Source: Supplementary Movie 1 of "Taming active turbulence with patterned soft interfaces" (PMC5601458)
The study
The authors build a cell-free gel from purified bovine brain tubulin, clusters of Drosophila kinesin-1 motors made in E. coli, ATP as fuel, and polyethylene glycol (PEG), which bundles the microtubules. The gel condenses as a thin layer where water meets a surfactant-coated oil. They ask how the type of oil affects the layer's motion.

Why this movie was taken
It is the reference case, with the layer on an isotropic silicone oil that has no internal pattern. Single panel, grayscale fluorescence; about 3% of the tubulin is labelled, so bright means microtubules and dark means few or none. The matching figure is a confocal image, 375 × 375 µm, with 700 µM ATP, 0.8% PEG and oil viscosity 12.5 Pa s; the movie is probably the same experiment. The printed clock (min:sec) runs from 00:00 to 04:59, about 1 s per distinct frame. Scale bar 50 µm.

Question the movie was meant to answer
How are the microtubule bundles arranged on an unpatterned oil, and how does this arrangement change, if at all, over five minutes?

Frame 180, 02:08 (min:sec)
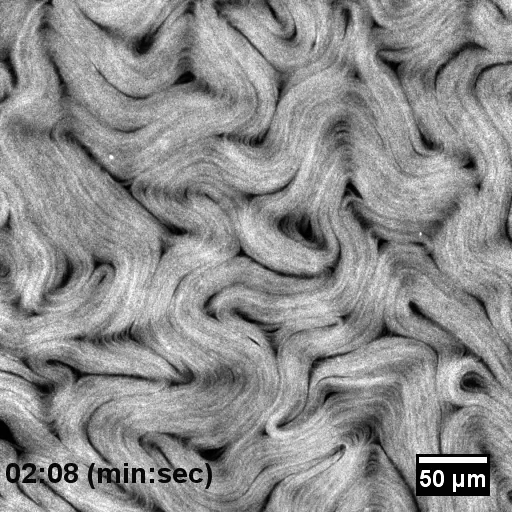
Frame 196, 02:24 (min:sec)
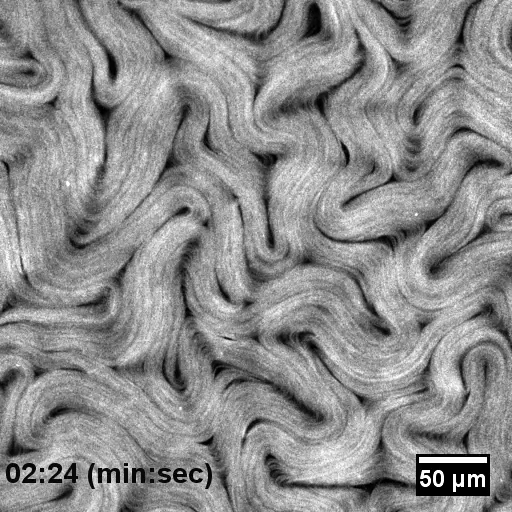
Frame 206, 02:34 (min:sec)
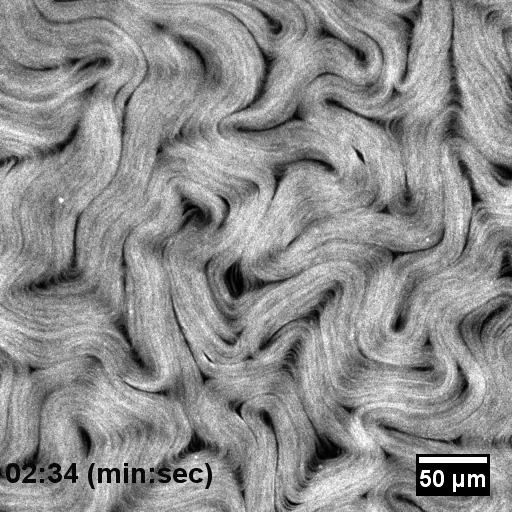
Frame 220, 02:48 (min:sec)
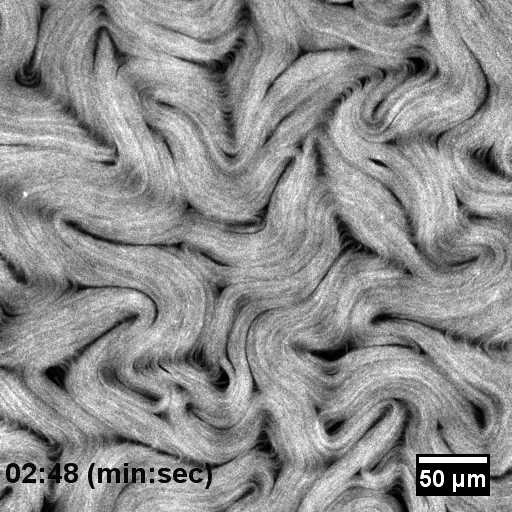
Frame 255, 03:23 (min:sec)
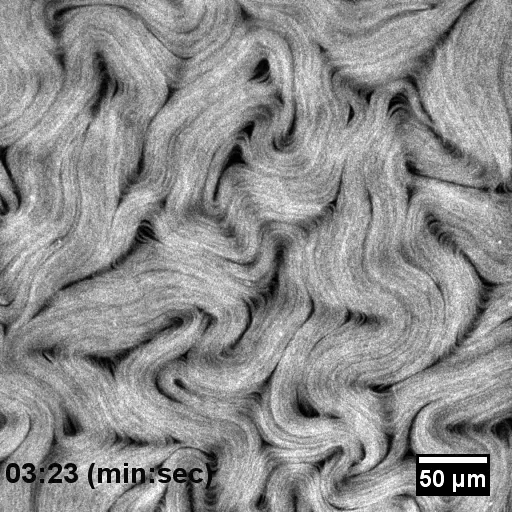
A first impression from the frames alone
A small lens-shaped hole seems to survive for about 50-70 s while the sheet around it refolds several times. Seen: at 02:16 a vertical seam contains a short, sharp-edged dark slit. A similar slit, roughly 10-15 µm long and a few µm wide by eye, is in nearly every later close-up panel until 03:25. Aligned bundles part around it and rejoin at both ends. It turns with the local bundles: steep at 02:33, nearly flat at 02:42-02:59, tilted the other way at 03:07, upright at 03:16-03:25. It moves only a few tens of µm in total. The notes do not mention it. They report that many seams heal in about 10 s and that local alignment is half forgotten in about 7 s, so this gap is unusually persistent. It looks charge-neutral, unlike gaps at ±1/2 cores. Inference: it may be a seam remnant held open by tension along the bundles, or bundles wrapped round an inclusion such as an oil droplet, a bubble or unlabelled debris. Identity between sampled panels is inferred.

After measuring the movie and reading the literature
Small hole survives minutes in churning filament sheet
In one movie of a protein-filament sheet that constantly folds and heals, one lens-shaped hole about 3 by 12 micrometres stayed open for at least 70 seconds and probably about 210, perhaps because filaments flow round a tiny unlabelled object that nobody has yet seen.

What could not be tested comes first. No channel shows whether an object fills the hole, and no other movie is on unpatterned oil, so the cause is unproven and the case is one hole in one movie.

In this sheet, empty gaps are normally seams or ±1/2 defect cores that are swept and healed. The reader noticed a slit that did not heal. That is correct: it is linked in 70 of 70 frames from 192 to 261, moves 89 µm along its path, turns nearly half a circle and stays within a few degrees of the local bundles. Director winding round it is mostly zero (55 of 61 frames in 194-254). The check reads a known +1/2 core well, but known -1/2 cores reliably only at the largest radius, where the hole is neutral in 45 of 61.

It is also older than reported. It leaves a closing seam at 190-194, was already present from 103, and before that splits from a crescent that began as a lens at the first frame. At the split, raw overlap is zero, but carried back with the flow the lens falls 95% inside the earlier gap at 102; inside the crescent the match fades to 54% at 94. The likely life is about 210 s, but only 70 s is free of hand-offs.

Deep isolated lenses are common at any instant (582 other detections), and -1/2 gaps last as long. What is unusual is staying an isolated empty lens: under the same tracker over 40 frames, 7 of 7 starts on this hole kept that state for at least 70% of frames, against 0 of 35 other lenses. The 7 starts are not independent.

I favour, at 0.55, an unlabelled object about 3 µm wide. The core is dark in 210 of 210 frames and its inscribed diameter stays above 2.9 µm, with area mostly 25-35 µm2 when isolated. Against this, other lenses have the same median width (3.31 against 3.37 µm), the gap swells far beyond this size in folds, and nothing solid is seen. An object-free scar held open by bundles remains possible. A second, thinner and only partly empty slit lasts 52 tracked frames.

After 262 it merges with a triangular gap; I claim nothing later. The paper, Fig. 1 and Supplementary Fig. 1 show no neutral hole. The nearest paper opened, the review PMC6104062, identifies empty regions with defect cores. Deliberate inclusions are known to me only from memory.

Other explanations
1) Object-free material hole held open by bundle tension, carried as a neutral scar. 0.35. FOR: lies beside seams at 180-194; ordinary width; length and area vary. AGAINST: 0 of 35 other lenses stay isolated as well over 40 frames. Cause untested.
2) Several unrelated slits in turn. Below 0.03 for 192-261; about 0.15 for 52-261, the weak points being the crescent before frame 97 and the seam merger.
3) Ordinary ±1/2 core. About 0.05 while isolated (-1/2 check imperfect); may coincide with a -1/2 core after 262.
4) Camera, stage or repeated-frame artefact. Below 0.02: it moves and turns with the bundles; no repeated frame in 52-351.

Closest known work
PMC6104062 Active nematics review (opened by keyword), nearest in print: says regions devoid of microtubules can be identified as defect cores. Same: empty regions in this material. Differs: this one is neutral and persistent.
PMC5601458 (opened): same movie, same reading of empty regions; an adsorbed tracer particle on patterned oil.
PMC11424714 (opening only): theory of a disk rotating in a weakly nematic film; not active.
PMC5793522 (opening only): particles in passive nematics.
From memory, not found by 7 searches and untested: deliberate mobile or elastic inclusions in microtubule active nematics. Left as new: one neutral empty lens surviving folds, cause unknown.

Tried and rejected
A check's tracker jumped to a neighbouring gap at 261. A check timed out or returned nothing; checks crashed. Tight-contour winding misread -1/2 gaps; replaced, still imperfect at 14 px. Raw gap lifetime does not single out the hole: two tracks are longer (one is its own 103-190 stretch) and -1/2 gaps last as long. The single-frame census does not either: 582 deep isolated detections are other lenses, with linked chains up to 28 frames. Automatic sizing of the second slit failed off-centre, then worked for 168-219. Raw overlap failed at 102/103 and at the fast step 103/104. Identity after 262 not accepted.

